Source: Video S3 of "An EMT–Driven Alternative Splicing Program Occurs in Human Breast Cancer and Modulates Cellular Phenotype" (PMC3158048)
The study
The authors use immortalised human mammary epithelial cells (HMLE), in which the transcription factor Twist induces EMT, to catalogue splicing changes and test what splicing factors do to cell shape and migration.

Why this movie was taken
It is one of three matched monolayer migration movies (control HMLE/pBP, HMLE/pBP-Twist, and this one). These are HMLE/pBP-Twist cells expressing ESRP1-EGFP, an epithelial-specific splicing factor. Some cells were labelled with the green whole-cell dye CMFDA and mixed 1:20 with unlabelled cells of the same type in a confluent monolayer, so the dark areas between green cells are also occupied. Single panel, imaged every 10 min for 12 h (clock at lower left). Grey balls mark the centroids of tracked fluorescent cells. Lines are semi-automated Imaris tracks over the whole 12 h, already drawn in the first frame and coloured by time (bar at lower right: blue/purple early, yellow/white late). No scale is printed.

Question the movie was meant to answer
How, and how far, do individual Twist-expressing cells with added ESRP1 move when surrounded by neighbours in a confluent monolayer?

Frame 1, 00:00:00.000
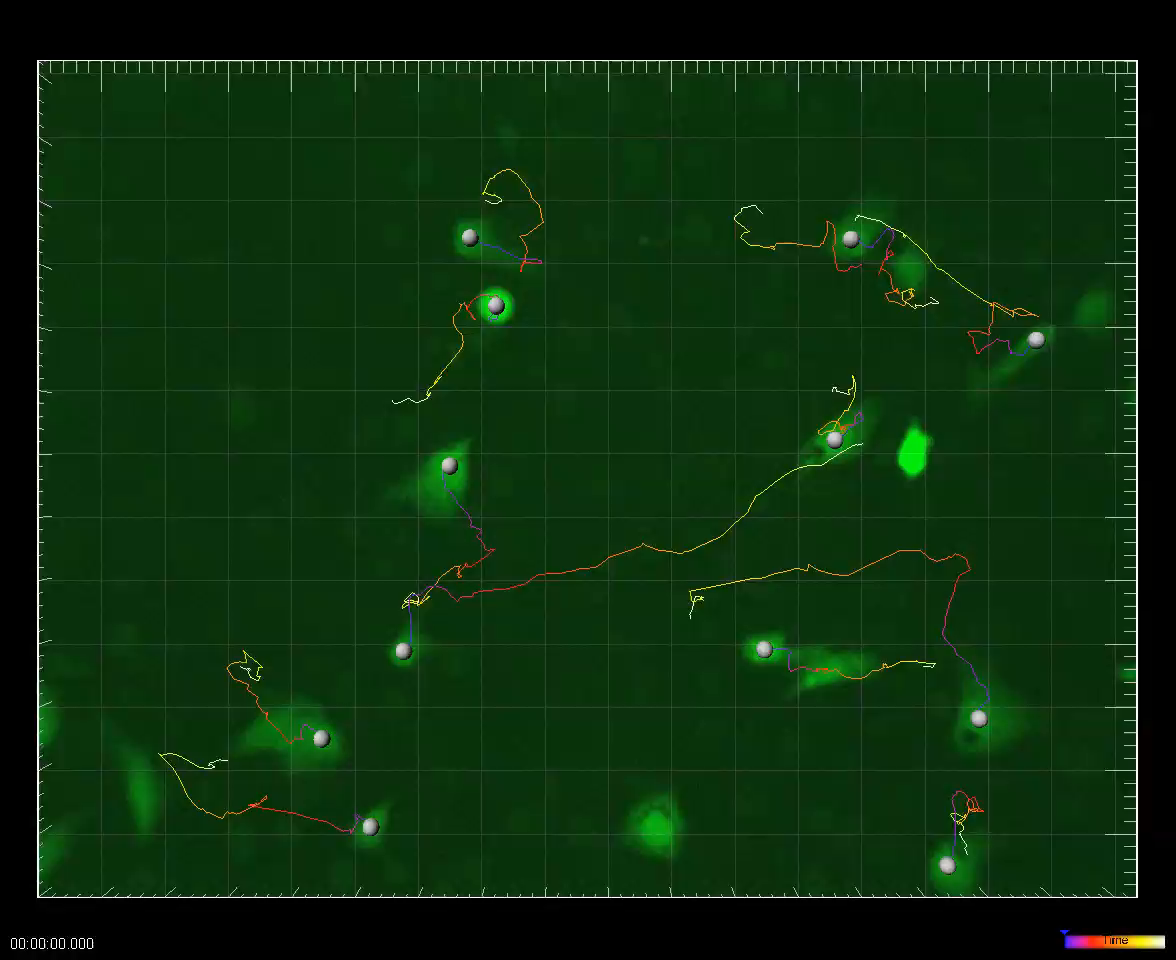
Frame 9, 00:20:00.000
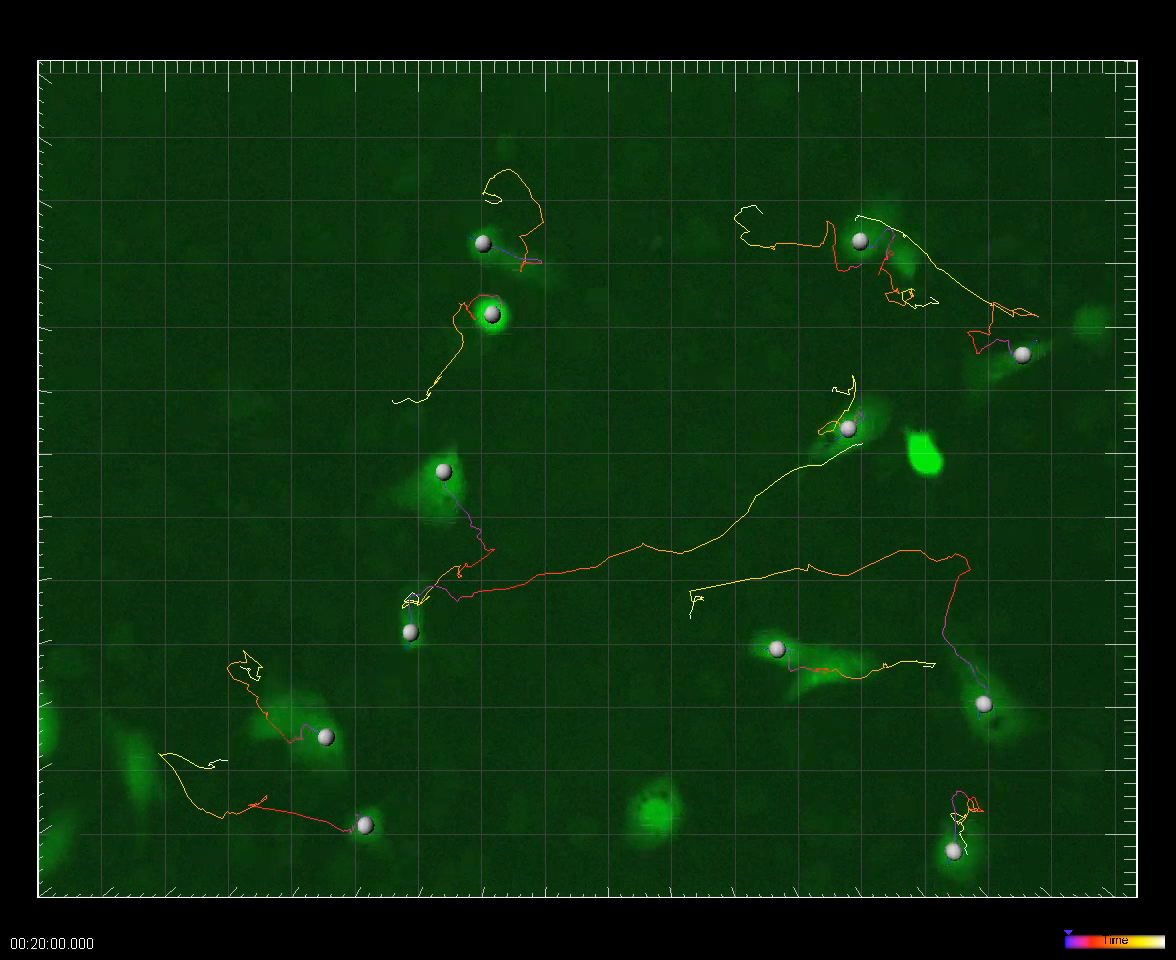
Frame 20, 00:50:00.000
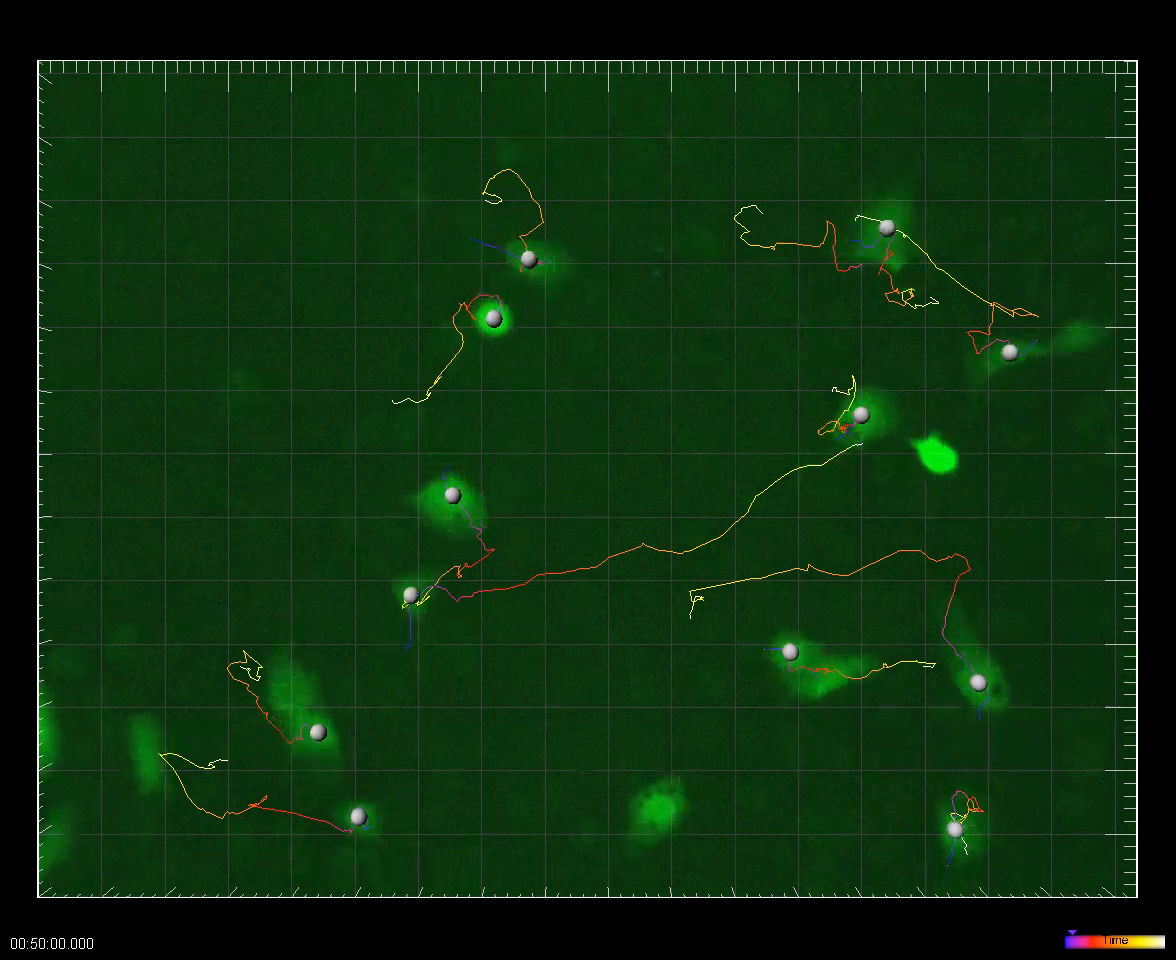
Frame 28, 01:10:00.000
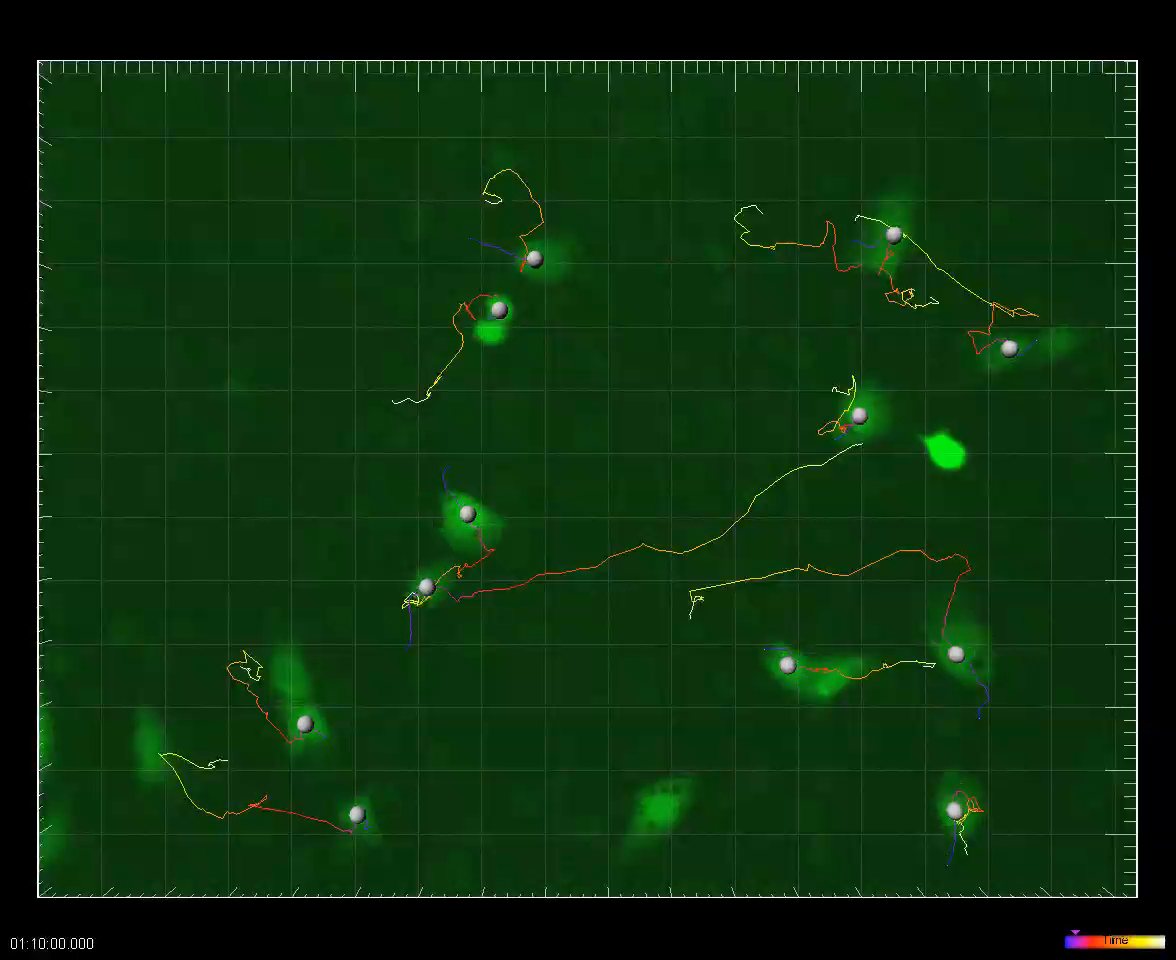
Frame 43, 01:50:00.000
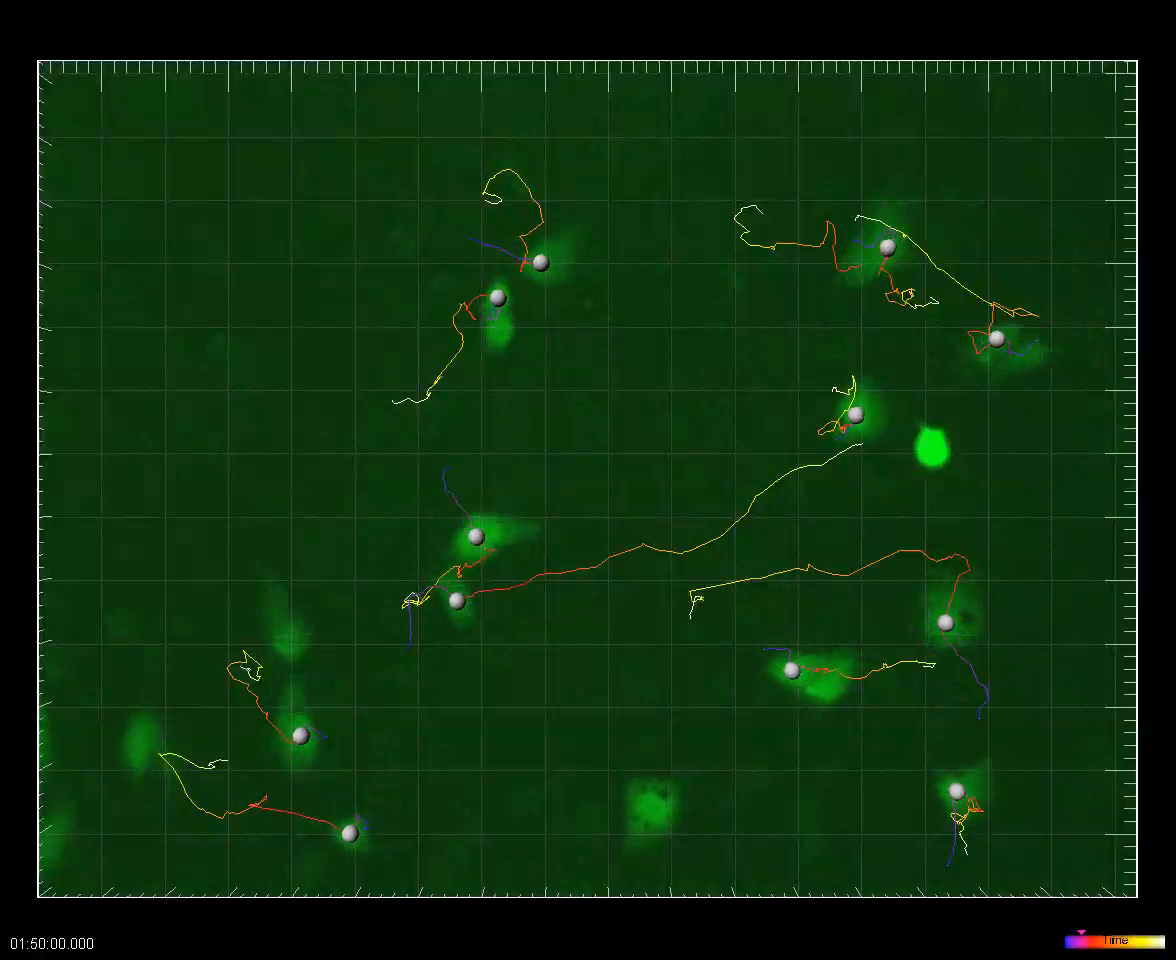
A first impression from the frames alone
Travel distance recovers with ESRP1 but neighbour coordination does not. Seen in tracks: cells reach very different distances on individual courses, with no sheet-wide flow. My earlier comparison gave median net displacements of about 0.8 (Twist), 2.2 (this movie) and 3.1 (control) grid squares, but shared headings only in control. Inference: the splicing programme may control persistence or escape from contact separately from the junctional coupling that aligns neighbours, which Twist may suppress through transcription. This is a partial, two-component rescue rather than simple reversion to epithelium. It rests on one field per line, an assumed common scale, and possible stage drift in control.

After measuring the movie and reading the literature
ESRP1 restores cell speed, not shared direction
In one filmed field per cell type, Twist-transformed breast cells given the splicing factor ESRP1 crawled through a crowded layer about as fast as normal cells, but neither kept a straight course nor shared a direction with nearby tracked cells as the normal cells did.

What cannot be tested comes first: there is one field per line, no second ESRP1 movie, no E-cadherin rescue, and the unlabelled neighbours cannot be read through compression. 'Neighbours' below means nearby tracked cells.

Twist-expressing mammary cells nearly stop when surrounded by others. The paper reports that the epithelial splicing factor ESRP1 releases them and calls the result epithelial-like. The first reader proposed that only travel returns, not coordination.

The observation holds. Median net displacements are 0.76 (Twist), 2.21 (ESRP1) and 3.09 (control) grid squares; 7 of 13 ESRP1 tracks exceed every one of 14 Twist tracks. Among cells within three squares, 31 of 42 control pairs share headings (mean cosine above 0.5), against 2 of 18 ESRP1 and 1 of 15 Twist pairs. Smaller control subsets keep the alignment, and stage drift is excluded by a nearly stationary control cell and by alignment surviving both subtractions. The contrast is not perfect. Twist cells are weakly aligned in hours 4-8 (0.25, p<0.001), ESRP1 cells hint at it in hours 0-4 (0.21, p=0.08), and control alignment falls to 0.41 late.

The interpretation needs correcting. ESRP1 restores speed (0.37 squares/h, control 0.41, Twist 0.19) but not persistence: net/path 0.44 against 0.35 in Twist (p=0.54) and 0.69 in control. Fig S8B shows the same in over 100 cells per line, undiscussed in the text.

Control travel includes much shared flow. Removing the mean motion of the other cells brings control speed and 12-h distance below ESRP1, though the speed difference is absent in hours 8-12 (p=0.20). Control straightness is not explained away: in 4-h windows it stays at 0.81-0.83 against 0.56-0.65, p=0.09-0.16.

The movie flatters the rescue. It holds two extreme tracks of the pooled windrose; pooled displacement is about 40% of control.

Mechanism is inferred only. Low E-cadherin with ESRP1 (Fig 6A) fits missing alignment. Partial recovery of catenins at contacts and of barrier function (Fig 7), and leaving Matrigel in contact (Fig S7), speak against a simple lack of coupling. The main rival is that control flow is local to one field.

Motility and cooperativity are known to separate in confluent airway epithelium (PMC7542457). New here is only the neighbour-heading contrast for ESRP1, in one field: a new case of a known kind. The authors' existing tracks, analysed field by field, could settle it.

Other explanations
1. The control flow is local to this field (density gradient, gap, edge) and ESRP1 was filmed in a quieter place. For: one field; flow fades after about 8 h. Against: the pooled control windrose has broad left and right lobes and ESRP1's does not (by eye); these could still come from few fields. Not testable here. About 30%.

2. Stage drift in control. Against: an untracked cell barely moves in x, cells diverge, alignment survives both subtractions. Under 5%.

3. Unequal scale. For: no printed scale. Against: grid counts match, and the paper's µm plots keep the order. Alignment does not depend on scale. About 5%.

4. Unrepresentative ESRP1 field. Partly true: two of its tracks are extremes of the pooled windrose. Pooled median displacement is about 70 µm against 175 control and 35 Twist (read from Fig S8B): about 40% of control, not about 70%. It exaggerates the distance rescue but does not create it.

5. Looser packing in the ESRP1 layer. Fig S8A shows rounded cells and debris; density was not measured. About 20% as a contributor.

6. Clustered sister cells in control. Against: cosine still 0.49 at 4-7 squares. About 5%.

7. Time-dependent coordination, seen differently because layers were filmed at different stages. For: the window differences in a check. Against: control stays aligned in all 3 windows, ESRP1 significant in 0 of 3. About 15%.

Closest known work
Nearest opened: PMC7542457. In confluent airway layers, partial EMT and unjamming both mobilise cells, but only unjamming keeps junctions and builds cooperative packs; under partial EMT speed and pack size do not scale together. Same: motility and cooperativity separate in a confluent layer. Differs: TGF-beta or compression, not Twist and ESRP1.

PMC3158048 (source, opened): same cells; plots the distance, speed and persistence parts; no neighbour analysis found.

PMC5668885 (opened): ESRP1 in mesenchymal ovarian cancer cells reduces migration and raises CDH1. Opposite direction, population assay.

PMC6131553, PMC8307614, PMC9820126, PMC4902125 (abstracts only): coordination in epithelial layers and the role of adhesion or cadherins; none of the abstracts tests a splicing factor.

Left as new: the neighbour-heading measurement showing that ESRP1 raises speed without alignment. Searches in checks found no such report.

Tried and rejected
- 'Control straightness is mostly collective flow': narrowed after a check. It holds for 12-h net/path (0.69 to 0.46) but not in 4-h windows (0.81-0.83 after subtraction). As a check, subtracting the same flow randomly rotated leaves control at 0.73, so the 12-h drop is not merely a cost of subtraction.
- 'Twist cells are entirely uncoordinated': rejected; hours 4-8 give 0.25, p<0.001 (1 of 3 windows, uncorrected).
- Unlabelled neighbours through faint EGFP nuclei: destroyed by compression.
- Stage drift: rejected.
- Long-runner effect on distance: survives removing the top two cells.
- Persistence as the rescued component: rejected (Fig S8B).
- Active avoidance in ESRP1 (cosine -0.33 at <2 squares): only 9 pairs, not claimed.
- Clock: change detection split some time points; times were read off the printed clock and duplicates merged. Early Twist times are shifted by 10 min, which does not change displacements.

